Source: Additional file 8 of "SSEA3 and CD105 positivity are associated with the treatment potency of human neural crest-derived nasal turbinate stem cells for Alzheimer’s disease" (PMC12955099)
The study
The authors test nasal turbinate stem cells (NTSCs) from different donors in Alzheimer's model mice and in human cerebral organoids grown from iPSCs of Alzheimer's patients (AD-COs) or non-Alzheimer's controls (NAC-COs). Organoids are cultured for 5–6 days in a Transwell with or without NTSCs in the upper chamber.

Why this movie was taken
It is one of six raw time-lapse recordings comparing calcium activity in control and patient organoids, each mock-treated or cocultured with one of two NTSC preparations. This one is a control organoid, mock-treated (same medium and Transwell, no NTSCs). Which control line was used is not certain (probably NAC-CO#2). The live organoid, about 40 days old, is loaded with Fluo-4 AM (green, brighter when intracellular calcium rises) and imaged on a confocal microscope at 37 °C. Single panel, 60 frames; frame interval and scale are not given.

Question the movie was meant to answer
Does the calcium signal in a mock-treated control organoid change over time, and if so, where and in what pattern?

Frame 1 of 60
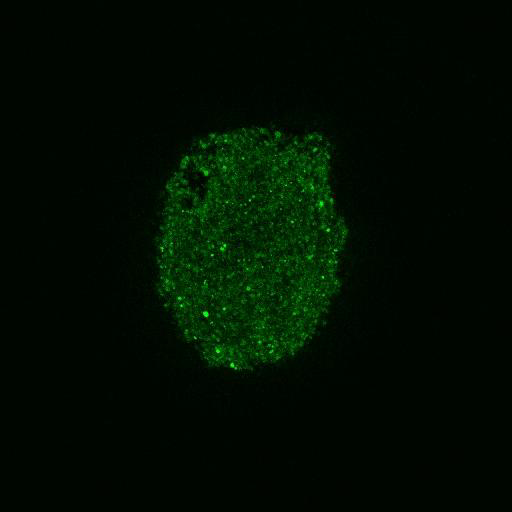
A control cerebral organoid of about 40 days is a dense, self-organised tissue in which, judging from other organoids of this age, neural progenitors lie beside young neurons whose synapses are still sparse. Live cells take up Fluo-4 AM and their esterases trap it, so the dye reports free cytosolic calcium. Resting cells keep that calcium near 100 nM by pumping it out or into the ER. Neurons raise it briefly when they fire and voltage-gated channels open, while progenitors can raise it more slowly by releasing ER stores. The recording asks whether this tissue, without NTSCs, generates such signals spontaneously, and whether they stay in single cells, spread, or synchronise.

At the start most of the organoid sits at a low, fairly even Fluo-4 level, consistent with largely viable tissue at resting calcium. Scattered cell-sized spots stand out, some along the margin and a few inside, with no patch of neighbours bright together. Each could be a cell caught in a transient, or one with chronically high calcium, heavier dye loading or damage; only change over time can separate these. The slightly dimmer interior probably reflects poorer dye penetration or light collection. The dark gap near one edge holds little loaded tissue, perhaps a small lumen or a site of cell loss.

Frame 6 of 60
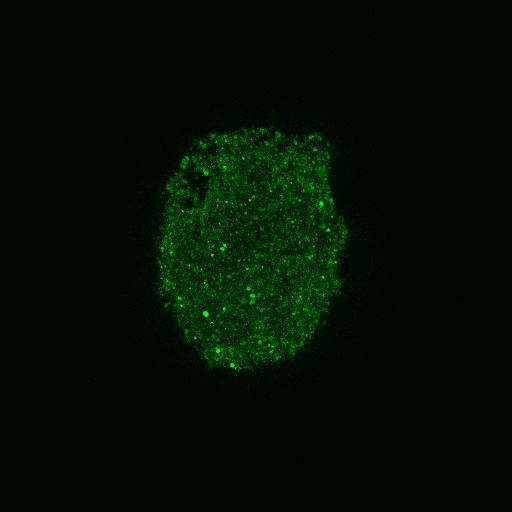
Two touching cells deep in the lower half of the organoid have raised their calcium, the first clear activity in this tissue. The first cell, only slightly above its surroundings before, roughly doubles its Fluo-4 signal within one frame at frame 4, next to a steadily visible cell that does not change. Its partner begins to rise at frame 5 and has also more than doubled by frame 6, while the first has dimmed slightly. A dim cell on their other side changes too little to count. The rise therefore appears in close neighbours one after another and, so far, goes no further.

That order suggests local signalling, probably IP3 passing through gap junctions or released ATP triggering ER calcium release, as is known among cortical progenitors [PMC4701926]. Immature neurons that are coupled or share input could look similar, and without the frame interval the speed cannot decide.

Most of the spots bright at the start have hardly changed, which favours steady high calcium, heavy dye loading or damage over transients. The rest of the organoid stays at baseline, with no synchronised response.

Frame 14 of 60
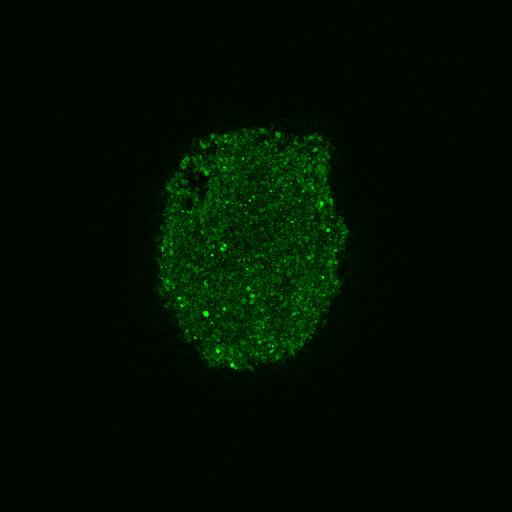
The two active cells deep in the lower half are clearing their calcium slowly, and the signal has barely spread beyond them. Both dim gradually after frames 6 and 7, yet at frame 14 each still keeps about two thirds of its rise, whereas the first cell had risen within a single frame. Steady spots elsewhere hold their brightness, so bleaching does not explain the fall.

A fast rise with a slow decline is the usual shape of a calcium transient: channels open quickly, then SERCA pumps return calcium to the ER while plasma-membrane pumps and exchangers expel it. Dye buffering may prolong the tail. This shape fits either ER release or firing, so the cell type remains open.

One more cell, about two cell widths away, brightens modestly and briefly around frames 9 to 12, peaking at frame 10, perhaps recruited by the pair or active by chance. No others follow, so whatever linked these cells probably fell below the threshold for triggering the next ones. The rest of the organoid shows no clear transient, leaving activity sparse and local, without network-wide synchrony.

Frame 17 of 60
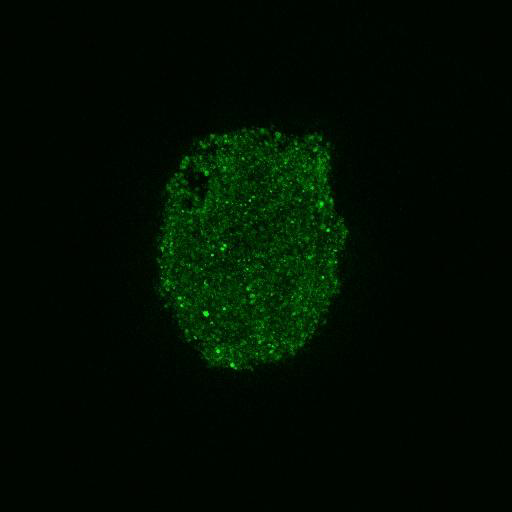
A patch of cells just inside the margin below the organoid's upper right corner has started to raise its calcium together, the first coordinated response in this tissue. One cell there had stood slightly above rest since frame 13; at frame 16 several close neighbours brighten with it, and by frame 17 the active patch has more than doubled in area and reaches cells further inward and toward the corner. Each cell's rise is modest, so the patch looks like a faint brightening rather than a set of flashes. The steady spots within and beside it hold their place and brightness, so local movement or refocusing is unlikely.

Recruitment from a small starting area suggests a signal passed between neighbours, probably IP3 through gap junctions, released ATP, or excitation among coupled immature neurons. The dye cannot say which.

The pair deep in the lower half is still clearing its calcium and remains well above rest, about eleven frames after its peak. The second cell regains a little signal at frames 15 and 16, perhaps a small further release. The tissue outside these two sites stays at baseline, so the response is regional rather than organoid-wide.

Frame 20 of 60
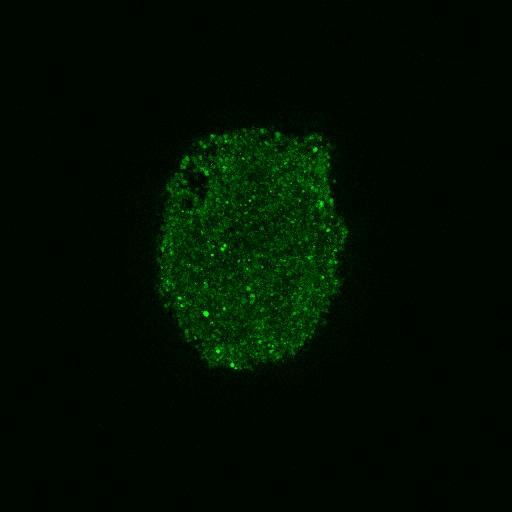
A local calcium wave is passing through the upper right of the organoid. The patch is broadest and brightest at frame 18, when it covers about 4% of the section, and then fades in its core while cells at its edge are still rising. One at its lower edge flashes and peaks at frame 19. The cell just inside the upper right corner climbs through frames 19 and 20, and one at the margin lights at frame 20. Onset is later the further a cell lies from the starting area, and many cells stay up only two to four frames, so the signal spreads outward through neighbours instead of arriving everywhere at once.

In the embryonic cortex, radial glia carry such waves by IP3-driven store release and released ATP [PMC4701926], while embryonic retina makes small and large waves that depend on gap junctions and acetylcholine [PMC9988258]. Either kind of coupling could act here. The wave does not invade the rest of the organoid, so cells beyond the patch were probably uncoupled, refractory or below threshold.

The pair deep in the lower half continues its slow decay with no lasting second rise. It lies far away and its timing is unrelated, so it probably did not start the wave.

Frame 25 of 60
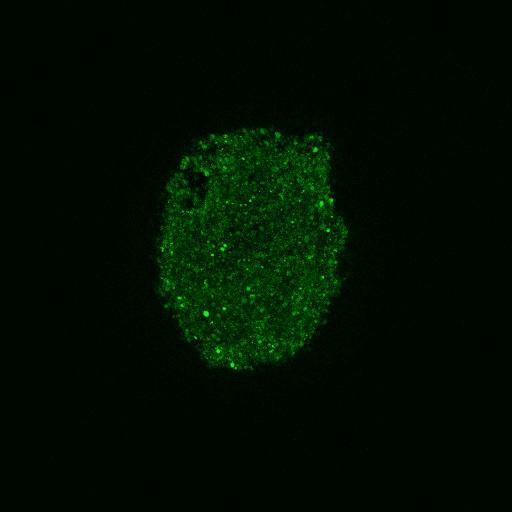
The wave at the upper right is ending: most of its patch clears its calcium by about frame 25, while a few cells on its fringe are still active. The cell at the upper right corner peaks at frames 21 and 22 and declines slowly, still well above rest at frame 25, so it holds calcium longer than most cells the wave passed. An interior cell beyond the patch's inner edge rises sharply at frame 21, peaks at frame 22 at nearly double its resting signal, and has lost more than half of that rise by frame 24.

Near the right margin, below the patch, the dim cell beside a steadily bright one also climbs from about frame 20 to a peak at frame 24. Its steady neighbour does not change, so focus drift is an unlikely cause. These late cells are probably recruited at the wave's edge, although chance activity in any one of them cannot be excluded.

Deep in the lower half, the pair has now lost more than half of its rise without a lasting second release. SERCA and plasma-membrane pumps are evidently outpacing release or entry at all these sites. No signal crosses into the rest of the organoid.

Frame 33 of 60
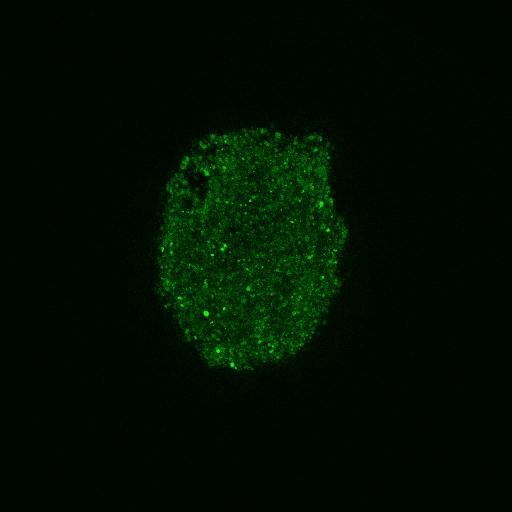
The last cells of the upper right wave have returned to rest. The corner cell drops steeply between frames 26 and 28 and reaches its resting level by about frame 29, some eight frames after its peak. The cell near the right margin falls over the same frames and is back at baseline by about frame 29, and the interior cell has recovered by frame 27. Steady spots elsewhere persist, so bleaching or a general focus shift is unlikely. SERCA and plasma-membrane extrusion probably removed the calcium once release or entry stopped.

The fringe cells recovered later than the core of the patch, as expected if they were also recruited later, and nothing re-ignites behind them. ER stores or IP3 receptors may still be recovering, or the trigger may simply not have recurred.

The pair deep in the lower half also nears rest: its second cell is down by about frame 27, while the first is close to its starting level and still edging lower. Its recovery has taken more than twenty frames, far longer than in the wave's cells, so clearance is slower there or release was prolonged. The organoid is quiet at frame 33.

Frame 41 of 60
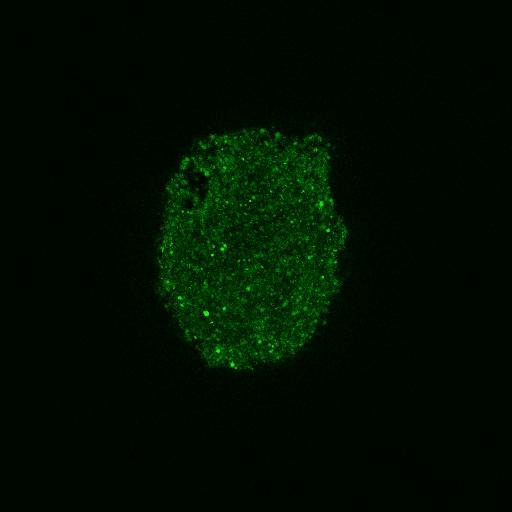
After a pause, another cell in the lower half begins to raise its calcium. It lies between the earlier active pair and the right margin, rests at its usual level through frame 38, brightens at frame 39, and by frame 41 is about a third above rest and still climbing. Its neighbours stay at baseline, so this is so far a single-cell event, unlike the wave at the upper right. A stepwise rise over several frames fits gradual ER release or repeated firing whose calcium adds up between frames.

Between frames 33 and 38 no cell makes a clear new rise. The corner cell and the patch around it remain at rest, and the first cell of the lower pair settles at or below its starting level, which ends the slowest recovery seen here. Pumps are holding resting calcium across most of the tissue.

The bright spots in the interior and along the margins keep their signal, so lost focus or dye is unlikely to hide activity. Their persistence further favours chronically high calcium, heavy loading or damage over firing. Spikes too brief for the unknown frame interval could still be missed.

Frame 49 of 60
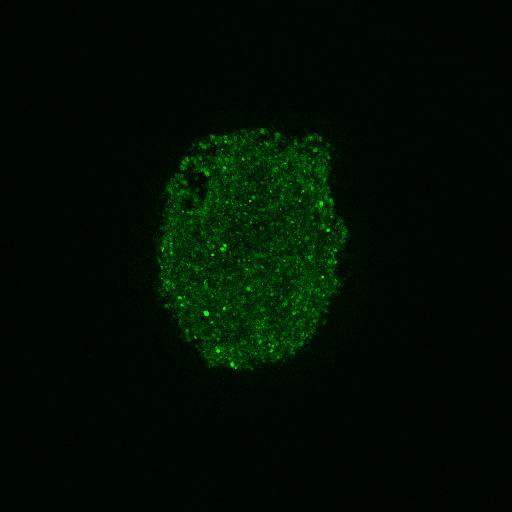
The single cell between the earlier active pair and the right margin completes its rise and starts to clear its calcium. Its Fluo-4 signal climbs to a peak at frame 45, about half again its resting level, then falls steadily and has lost about half of that rise by frame 49. It took about six frames to peak, whereas the first cell deep in the lower half had risen within one, so its calcium probably built up by gradual ER release or summed firing rather than one abrupt discharge. SERCA and plasma-membrane pumps now outpace the source.

No neighbour follows it, which means that a sizeable rise in one cell is not enough to start a wave here. The patch at the upper right may have had stronger coupling, more excitable cells or a larger trigger.

Neither earlier active site re-fires, so these cells are not regular oscillators on this timescale. The faint cell in the left interior and the small spots beside the steady pair near the centre change no more than the flicker. The steady spots persist, and nothing spreads or synchronises.

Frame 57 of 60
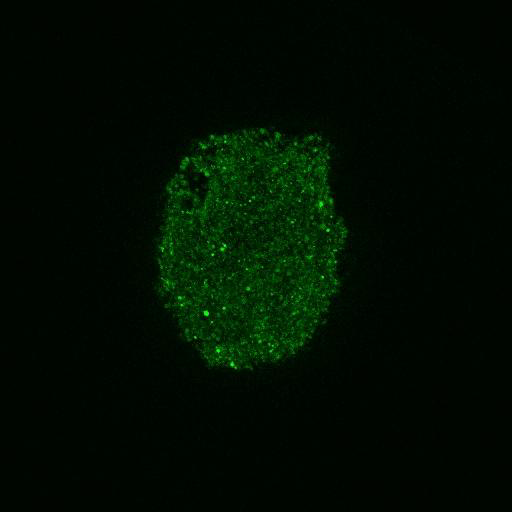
The organoid returns to rest as the single cell in the lower half finishes clearing its calcium, reaching its resting level by about frame 51 or 52. The whole episode lasted about twelve frames from its start at frame 39 and never left that cell. From then to frame 57 no cell makes a clear new transient, and the faint cell in the left interior stays within the flicker.

The steady spots still hold their signal, which means the dye and focus could still reveal another slow transient. Neither the pair deep in the lower half nor the patch at the upper right re-fires, so their triggers were probably occasional, such as local ER release or a chance burst of firing, rather than a pacemaker. So far this control tissue has shown one local wave and a few isolated episodes, but no organoid-wide synchrony. One optical plane and an unknown frame interval could hide brief or deeper events.

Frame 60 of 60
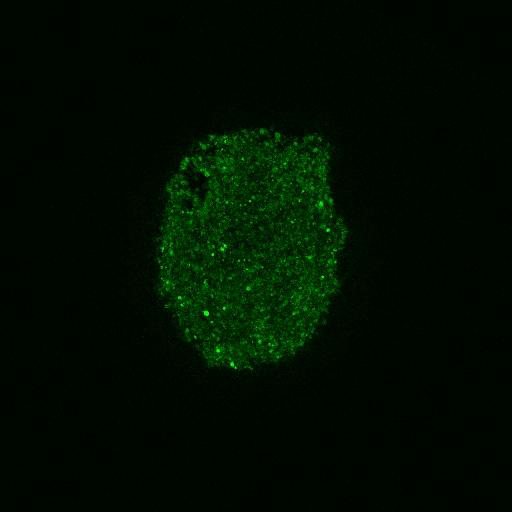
The organoid ends the recording at rest: no cell makes a clear new calcium transient between frames 57 and 60, and the tissue has been quiet for about eight frames. The steady spots hold their signal, and the faint cell in the left interior varies only within the flicker.

Over the whole recording, calcium in this control tissue changes locally and in more than one pattern: first in two touching cells deep in the lower half, then as a short wave through a patch at the upper right with late cells on its fringe, and last in a single cell in the lower half. Each rise faded without crossing the tissue or recurring. This fits occasional ER release or immature firing, with pumps restoring resting calcium and coupling strong enough to recruit neighbours in one region but not the whole organoid. Fluo-4 alone cannot separate progenitors from neurons, and in brain slices loaded with it neuronal signals can be only a few percent [PMC11727817]. One organoid in one optical plane cannot show whether this is typical of controls or differs from patient tissue.

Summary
The cells of this control organoid hold cytosolic calcium low by pumping it out or into the ER, and Fluo-4 brightens when release or entry briefly outpaces the pumps. Most of the tissue stays at rest throughout.

Deep in the lower half, one cell raises its calcium abruptly at frame 4 and a touching cell follows at frames 5–6. Both clear slowly, still well above rest at frame 17, losing half of the rise by about frames 21–22 and nearing rest around frames 27–33. At the upper right, a patch just inside the margin begins to brighten at frame 16, is broadest at frame 18 (about 4% of the section), and fades by about frame 25. Its cells rise later the further they lie from the starting area. Late cells include the corner cell (frames 19–29, peak 21–22), an interior cell (peak 22) and one near the right margin (frames 20–29, peak 24). A single cell in the lower half then rises from frame 39, peaks at frame 45 and recovers by about frame 51. Steadily bright spots persist throughout.

Local ER release or firing by immature neurons, followed by pump-driven recovery, probably explains these episodes. Coupling was enough to carry a wave through one region, but not across the tissue.

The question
Yes, the calcium signal changes, locally and in three patterns: a touching pair (from frame 4), a regional wave (frames 16–25, with fringe cells until about 29) and a single cell (frames 39–51). The pair is still bright at frame 17, the patch peaks at frame 18, the corner cell is bright at frame 25, and the late cell is still raised at frame 49. All are at rest at frame 60. No site clearly repeats, and no organoid-wide synchrony appears.

The movie answers the question partly: where and in what pattern are clear for slow signals in this plane, but rate and duration are not, because the frame interval is unknown. Brief spikes or deeper events could be missed. A patch of this size does not appear in the patient mock recording or in the control recording with NTSCs-H, but one organoid per condition cannot establish a difference.

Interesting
First, the patch at the upper right recruits cells outward from a small area while the rest of the tissue stays silent. Radial glia are known to carry waves by IP3 and ATP [PMC4701926], and coupled immature neurons could too. The wave and its outward order are well supported; the mechanism is not. Faster imaging with carbenoxolone, apyrase or tetrodotoxin, then SOX2 and MAP2 staining of the same cells, would test it.

Second, decay differs between sites: many cells in the wave are up for only two to four frames, whereas the lower pair takes more than twenty to clear. Prolonged ER release, slow clearance or a different cell type could explain this. The difference is certain, its cause is not. Timed imaging with low external calcium or thapsigargin would separate entry from store release; a lower-affinity dye would test buffering.

Third, scattered cells stay bright from frame 1 to frame 60, perhaps from calcium overload, damage or heavy dye loading. Persistence is certain, cause unknown. A death dye, caspase staining and a ratiometric calcium indicator would distinguish these.

